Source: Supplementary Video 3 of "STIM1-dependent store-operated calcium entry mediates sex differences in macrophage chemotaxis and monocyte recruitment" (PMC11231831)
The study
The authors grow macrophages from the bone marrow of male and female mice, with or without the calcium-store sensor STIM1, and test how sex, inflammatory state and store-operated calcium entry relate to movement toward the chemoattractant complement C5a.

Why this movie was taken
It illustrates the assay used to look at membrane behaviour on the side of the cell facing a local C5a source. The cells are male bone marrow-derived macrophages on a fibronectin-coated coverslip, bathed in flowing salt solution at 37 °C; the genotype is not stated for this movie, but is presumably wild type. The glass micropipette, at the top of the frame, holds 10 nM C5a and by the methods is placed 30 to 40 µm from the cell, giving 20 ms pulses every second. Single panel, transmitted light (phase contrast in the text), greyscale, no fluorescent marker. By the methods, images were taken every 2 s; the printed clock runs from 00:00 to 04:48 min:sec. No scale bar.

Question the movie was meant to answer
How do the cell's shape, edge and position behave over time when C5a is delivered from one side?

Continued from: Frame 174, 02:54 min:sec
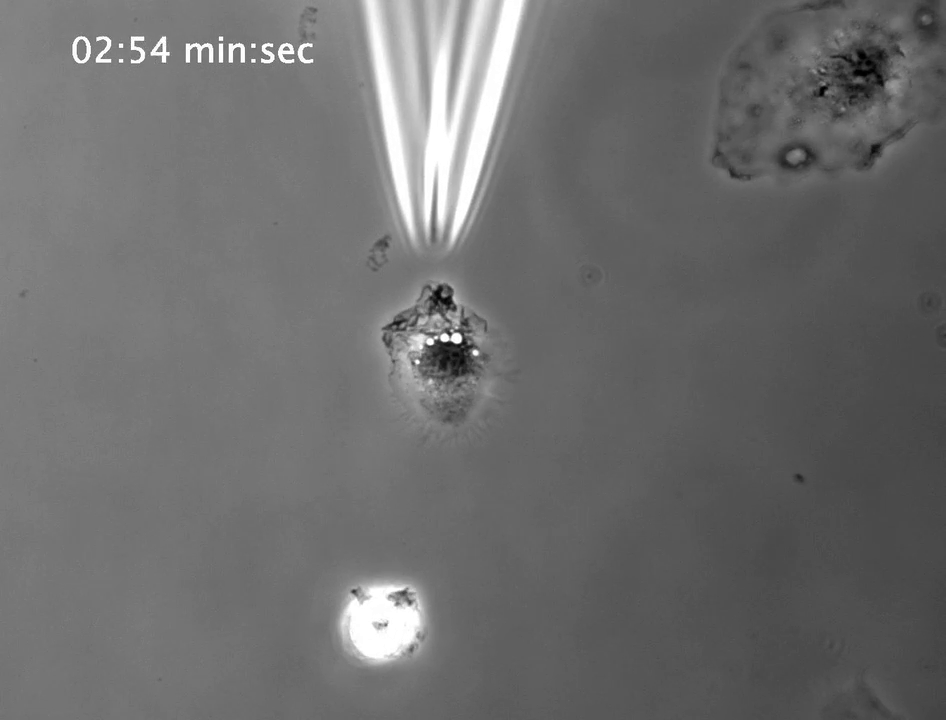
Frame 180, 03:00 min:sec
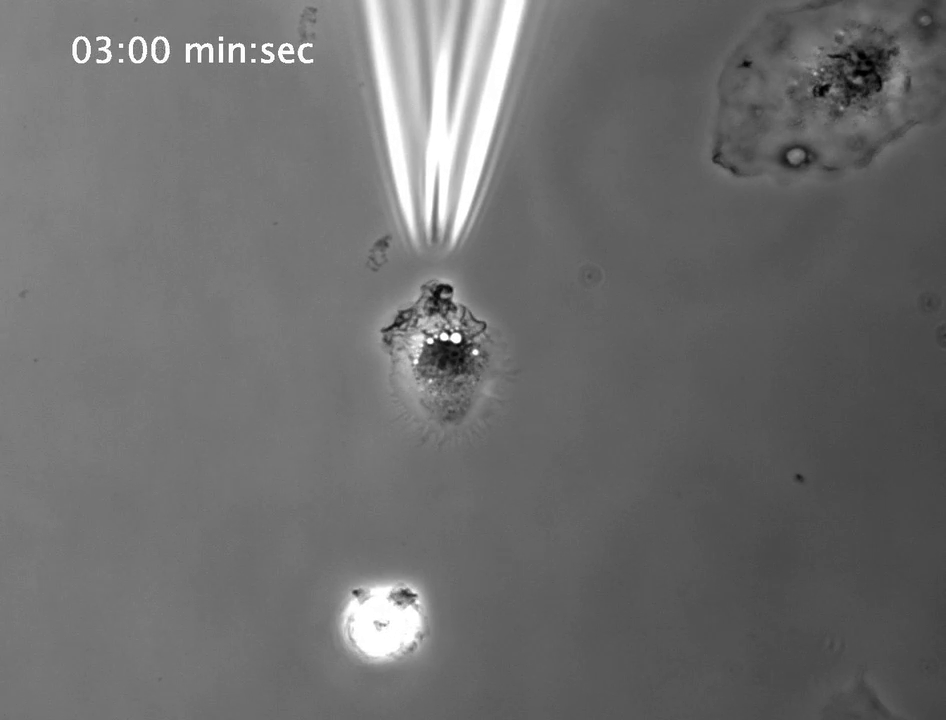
The macrophage renews thin membrane around its ruffled tip, giving the lobe at most a very small gain toward the C5a source. A pale rim appears beside the dark knob from about 02:58, and the knob opens into a clearer loop. Branched actin is therefore probably spreading membrane outward again while still lifting it into a cup-like ruffle; no closure is seen.

The two shoulders behave differently. On one, the angular folds, including an upright inner ridge, give way to a single curved fold along a smoother, slightly fuller margin, probably as ruffles merge or flatten. On the other, the pointed fold thickens without extending. Several small bright bodies become visible along that side of the nucleus, possibly new or arriving macropinosomes, although a slight focus change, which also sharpens the rear fibres, could reveal existing ones. The large vacuoles and nucleus shift by no more than about 1% of the starting cell width, so the body's creep continues too slowly to stand out here.

The larger neighbour loses its near-edge fold and raises a small dark one elsewhere on its lamella, again without extending toward the pipette.

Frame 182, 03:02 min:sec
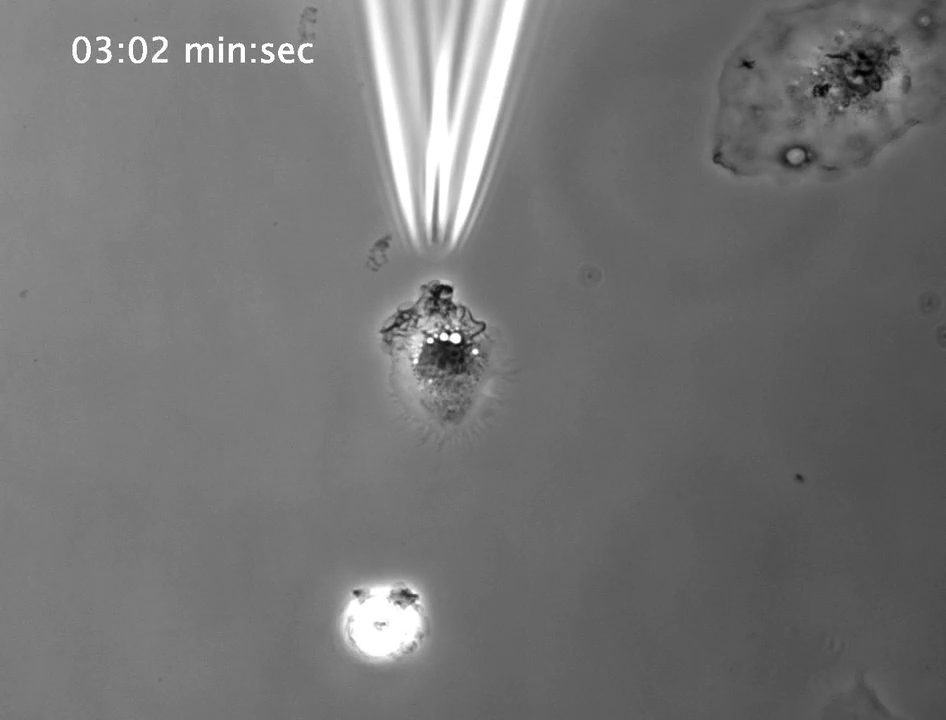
The macrophage keeps reworking its ruffled front without bringing it closer to the C5a source. In these two seconds the lobe's tip stays at the same distance from the pipette while its dark knob becomes slightly more compact. The fold on one shoulder bends into a wavier line, and the opposite shoulder's point looks a little more branched. Branched actin is probably still turning over in these ruffles, but any outward push is balanced by rearward flow or spent lifting membrane. No cup is seen to close.

The large vacuoles stay against the front of the nucleus, and neither the nucleus nor the fringed rear moves, so the body still lags behind a persistently polarised front.

The larger neighbour keeps its ring-shaped vacuole and edge in place while a small fold on its lamella darkens into a star shape. This again shows local surface activity without extension toward the pipette.

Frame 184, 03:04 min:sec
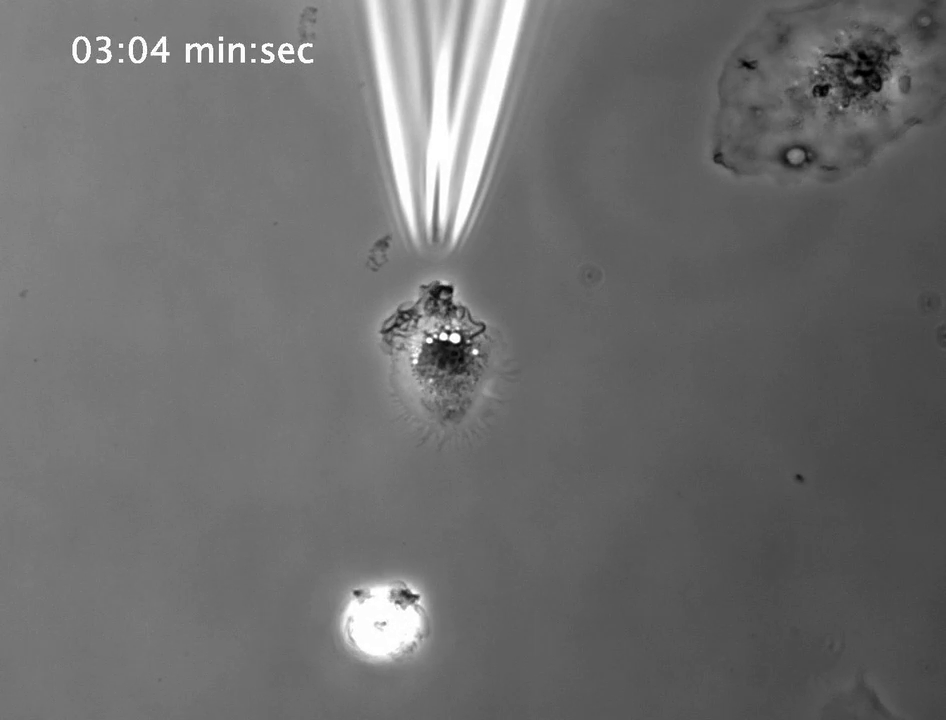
The macrophage holds its polarised shape and only rearranges the ruffles at its front, gaining no ground toward the C5a source in these two seconds. The lobe's tip stays at the same distance from the pipette, while its dark knob arches more clearly around a pale centre. On one shoulder the pointed fold opens into a finer mesh of small loops, and the opposite shoulder's wavy fold barely changes. Branched actin is probably still being built and dismantled within these folds, with membrane lifted into cup-like shapes instead of spread forward. The pale centre could be medium held in an open cup, but no closure is seen.

The large vacuoles, nucleus and fringed rear show no detectable step, as expected for slow body movement over so short a time. Both neighbours are essentially unchanged, which makes the central cell's front the most active membrane here, though over too short a time to show directional bias.

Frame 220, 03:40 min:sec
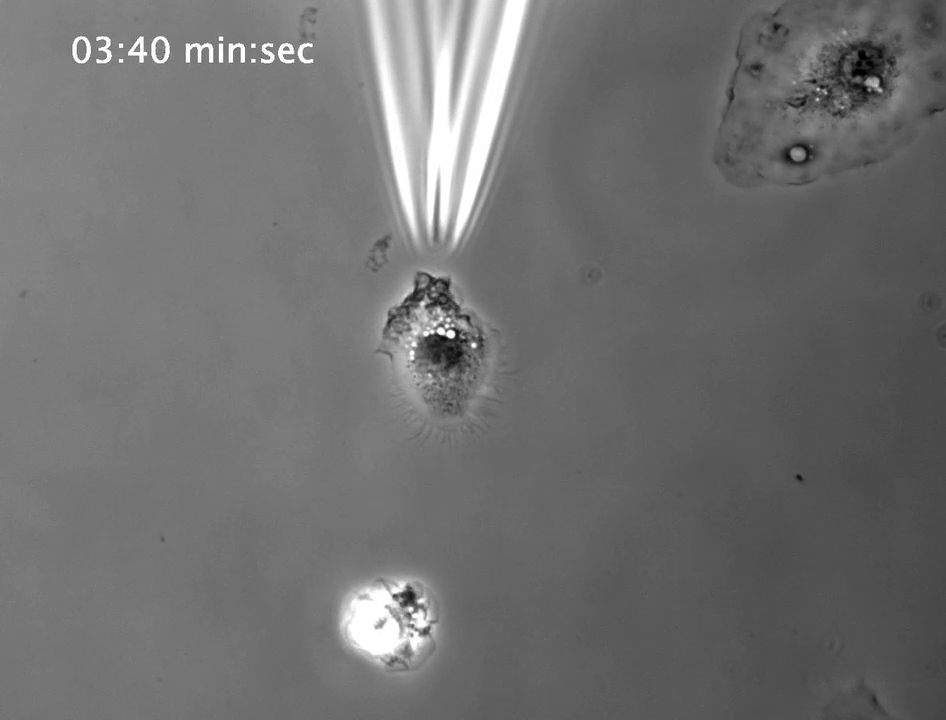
The macrophage gains ground toward the C5a source again while its body keeps creeping after it. The ruffled lobe stays nearly level until about 03:16, then lengthens and splits into small looped peaks, advancing by about 7% of the starting cell width and visibly narrowing the gap to the pipette. The nucleus and its vacuoles move forward by about 3%, at much the same slow rate as before, and the rear margin draws in, leaving longer fine fibres behind, which supports their reading as retraction fibres. Branched actin is probably pushing the front while myosin II helps pull the rear, so the front moves in bursts and the body more evenly.

Off-axis membrane fails again: one shoulder spreads a thin veil from about 03:10, which folds against the lobe by about 03:26, and membrane beside it withdraws to a small spike that is probably still attached. More small bright bodies appear ahead of the nucleus, consistent with continued macropinocytosis.

The rounded cell spreads a ruffled lamella with bright vacuoles along one flank, largely off the pipette direction, so it is evidently viable, contrary to my early suspicion. The larger neighbour loses its dark folds and gains bright bodies near its nucleus without advancing toward the source.

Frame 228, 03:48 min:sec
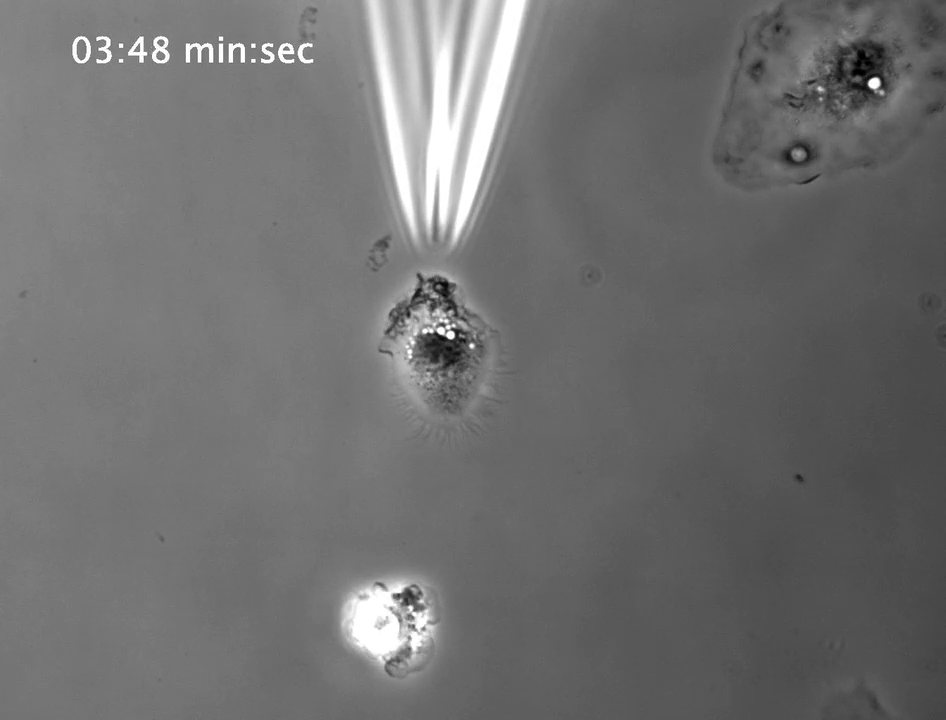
The macrophage pauses after its recent gain and refolds the membrane at its tip. Over these eight seconds the paired looped peaks collapse into a compact dark knob around a small loop, with one short peak left beside it. The tip is level with its earlier position or very slightly withdrawn. Branched actin is probably still assembling there, but rearward flow and lifting of membrane cancel the forward push; no cup is seen to close.

The leftover spike on the flank shortens into a small hook, probably because its attachment is giving way under tension. The nucleus, its vacuoles and the fibre-fringed rear shift by less than about 1% of the starting cell width, so the pause is clear at the front, but eight seconds are too short to show that the body's slow creep has stopped.

The rounded cell gathers its flank lamella into curled loops and extends a blunt lobe away from the pipette, arguing against a shared directional response. In the larger neighbour, one bright body near the nucleus becomes rounder and more prominent, perhaps by vacuole fusion, though slight defocus could contribute.

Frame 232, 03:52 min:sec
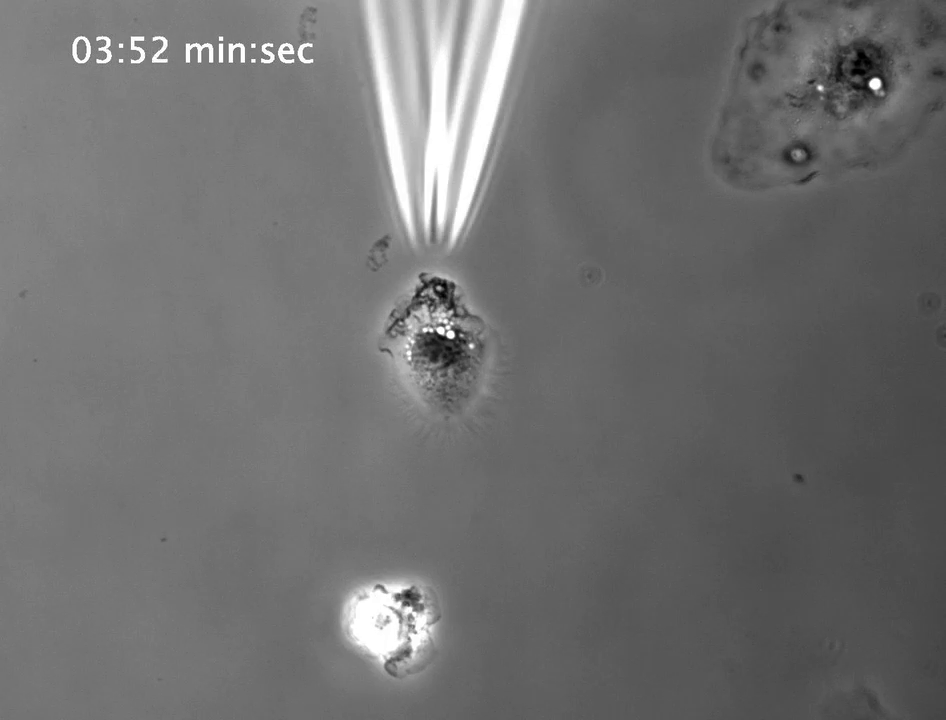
The macrophage's front stays busy but gains no ground toward the C5a source, so the pause continues. Over these four seconds the short peak beside the dark knob bends over into a small hook, while the small loop within the knob persists without visibly closing. Branched actin is probably still turning over there, lifting and folding membrane instead of extending an adherent edge. The pipette blurs strongly at 03:50 and is sharp again at 03:52, so it was probably moved for a moment and C5a delivery may have been disturbed.

On the shoulder away from the flank hook, the angular margin now looks like a smooth, rounded veil outlined by a thin fold. This may be fresh lamella spreading off-axis, or a ruffle opening out; earlier veils in such positions folded back.

The flank hook, nucleus and bright vacuoles hold their places. The rear fibres look fainter, but a small focus shift would explain this, so it is not evidence that they have detached. Neither neighbour moves or changes shape clearly.

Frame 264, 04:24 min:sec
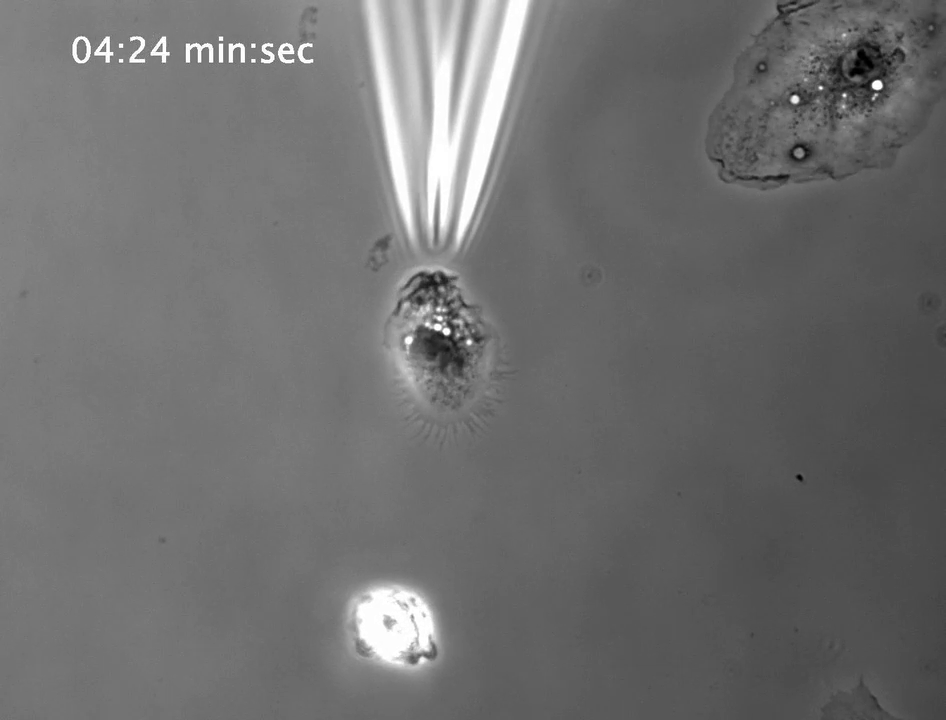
The macrophage replaces its narrow, knobbed tip with a broader ruffled front, and its brief reach toward the C5a source is mostly lost again. The knob frays from about 04:08 into thin wisps that come closest to the pipette at about 04:14 to 04:18. These fold back, and dark ridges arch across the front by 04:24, probably as branched actin spreads sideways, leaving at most a sliver of net gain. The flank hook is absorbed into a thin veil from about 03:58 and smooths against the cell side by about 04:12, so that membrane re-spreads instead of simply detaching.

More bright bodies fill the zone between ridges and nucleus; a sharp change of focus near 03:58 may reveal some existing ones. On one flank, a cluster of small bright bodies gathers into a single larger one between about 04:10 and 04:18, probably by macropinosome fusion. The nucleus advances by only about 1% of the starting cell width. The rear fibres reappear clearly with the refocus, confirming that their earlier fading was not detachment.

The rounded cell withdraws its flank lamella and lobe and becomes compact, probably by contraction, so its spreading was transient. The larger neighbour raises a near-edge fold that then thins, and gains a bright body, without advancing toward the pipette.

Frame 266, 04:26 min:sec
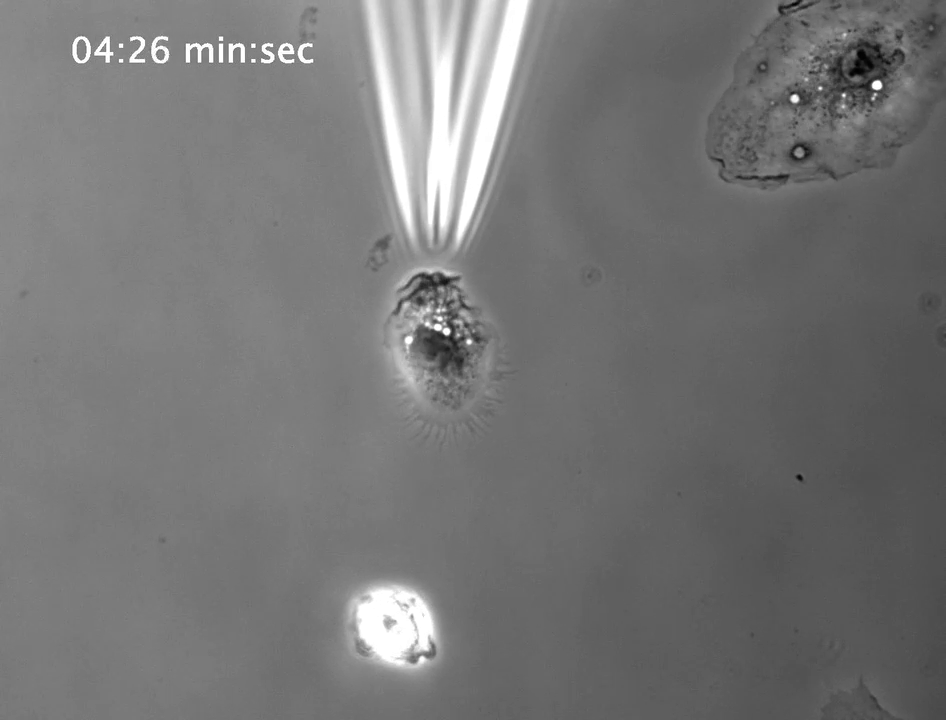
The macrophage keeps its broad, ruffled front and gains no ground toward the C5a source in these two seconds. Only the ridges change. The fold along the leading margin becomes flatter, darker and slightly longer across the front, and the curved ridge behind it on one shoulder looks more continuous. Neighbouring ruffles are probably joining sideways as branched actin assembles along the width of the front, continuing the switch from a narrow tip to a broad one. The new membrane still appears to be raised into folds instead of extending as an adherent sheet.

The bright vacuoles, nucleus and rear fibres hold their places, so neither vacuole movement nor body advance is detectable at this interval. The larger neighbour slightly reshapes the fold at its near edge, and the rounded cell stays compact, so neither moves toward the pipette.

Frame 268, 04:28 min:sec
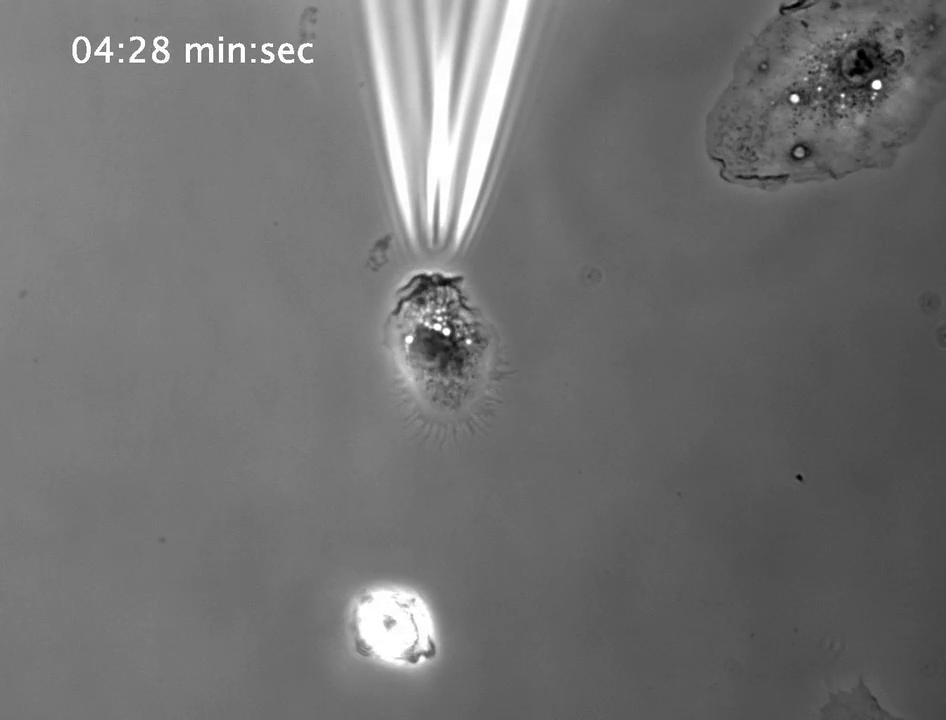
The macrophage holds its broad front toward the C5a source and only consolidates its ruffles, with no gain in ground over these two seconds. The leading fold is a little flatter and more compact, and it joins the curved ridge on one shoulder in a thicker, more continuous band. This slightly strengthens the idea of ruffles fusing sideways, probably as branched actin keeps turning over across the front while lifted folds, rather than adherent membrane, take up the new growth.

The bright vacuoles stay in their row against the nucleus, and neither the nucleus nor the fibre-fringed rear moves, so any transport or contraction is too slow to detect here. The neighbours are essentially unchanged, with neither extending toward the pipette.

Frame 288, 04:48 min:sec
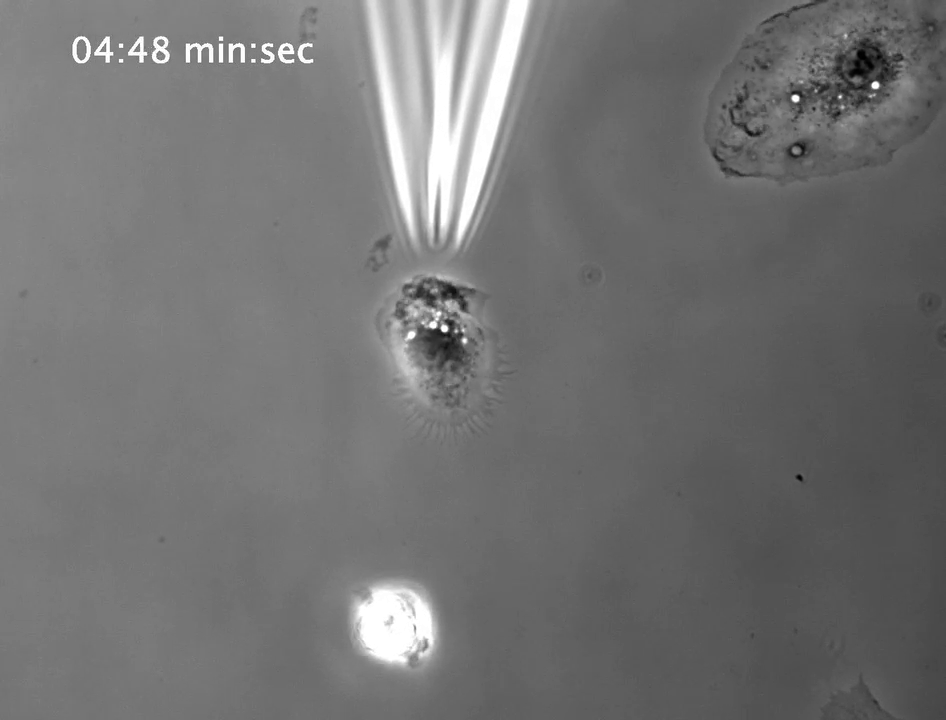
The macrophage breaks up its continuous front ruffle and spreads thin membrane sideways, while its leading edge slips back slightly from the C5a source, by about 4% of the starting cell width. From about 04:34 the dark band fragments into a mottled cluster with paler rounded spaces, probably as folds collapse and some close around medium; a slight focus change also softens it, and no single closure can be followed. From about 04:38 a thin veil draws out into a pointed corner on one shoulder, and by 04:48 another veil rims the opposite flank. Actin assembly has probably moved to the sides, as in earlier off-axis veils that failed.

The nucleus and its bright vacuoles still creep forward by about 1%, and the rear fibres barely shift. Over the whole movie, the cell therefore polarises and ruffles persistently toward C5a while its front advances in bursts. Its nucleus follows slowly, by about a fifth of the starting cell width in all.

The larger neighbour replaces its edge fold with curled ruffles farther inward, and the rounded cell loses surface folds, so neither shows the same directed front.

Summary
The macrophage turns a one-sided C5a supply into a ruffling front, and its body follows partway. From other work, C5aR1 mediates macrophage chemotaxis to C5a (PMC13061319), probably through Gi, PI3K and Rac to build Arp2/3-branched actin, while myosin II contracts the rear; none of these was labelled. The cell starts nearly round (00:00). Dorsal ruffles crowd the C5a-facing half by 00:16 and reach its margin by 00:36, as the opposite lamella quietens. By 01:32 ruffles are breaking into loops and bright vacuoles, probably macropinosomes. A broad sheet extends by 01:44, crumples, and gives way to a narrow lobe on the pipette axis by 02:28. The front gains again by 03:40, then mostly refolds, broadening by 04:24 and fragmenting by 04:48.

The nucleus creeps forward by about a fifth of the starting cell width. It starts near 01:12, moves fastest until about 01:52 and slows after 03:50, while the rear retracts, leaving probable retraction fibres.

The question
The movie answers this clearly for this one cell, but only partly for C5a as the cause. The shape changes from round to tapered, then to a shorter oval with a blunt front (00:00, 02:54, 04:48). The edge facing C5a ruffles continually, extends in bursts and refolds, while the far edge smooths, fringes and withdraws. Front and nucleus both move toward the pipette, and the gap to its tip shrinks by more than half, mostly before 03:48. The front comes closest at about 04:14 to 04:24, then slips back slightly. The neighbours reshape without comparable advance, but they lie farther away and differ in spreading. No pre-stimulus period, vehicle pipette or repositioned source is shown, and the pipette blurs briefly at 00:16 and 03:50, so delivery may not have been steady.

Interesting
The front probably drinks medium while it steers. One flank loop becomes a vacuole by about 01:02, and a front loop rounds into a bright body and settles against the nucleus between 02:06 and 02:16. Small bright bodies also gather into one on the flank at 04:10 to 04:18. Macropinocytosis with fusion is therefore likely, although phase contrast cannot prove sealing; it could recycle membrane or sample C5a. Fluorescent dextran in the bath and a macropinocytosis inhibitor would test this.

The rear gives way before the front gains ground: the far edge draws in between 00:36 and 01:12, while the front margin and nucleus hold. By 04:48 the rear has withdrawn somewhat farther than the front has advanced and the sides have narrowed, so the footprint shrinks. Contraction may start body movement before forward spreading catches up. The shrinkage is clear, its cause uncertain. Traction-force imaging with myosin II or ROCK inhibition would test it.

The front seems to choose among competing protrusions. Off-axis sheets fold back (01:58–02:28, 03:10–03:40), while the axial lobe lasts until it broadens near 04:24. Local Rac or calcium signals might select it; this is tentative from one cell. An earlier study found normal C5a chemotaxis in STIM1-deficient mouse macrophages (reviewed in PMC4824159), so the calcium part is open. Imaging Rac and calcium reporters while moving the pipette, in wild-type and STIM1-deficient cells, would test it.

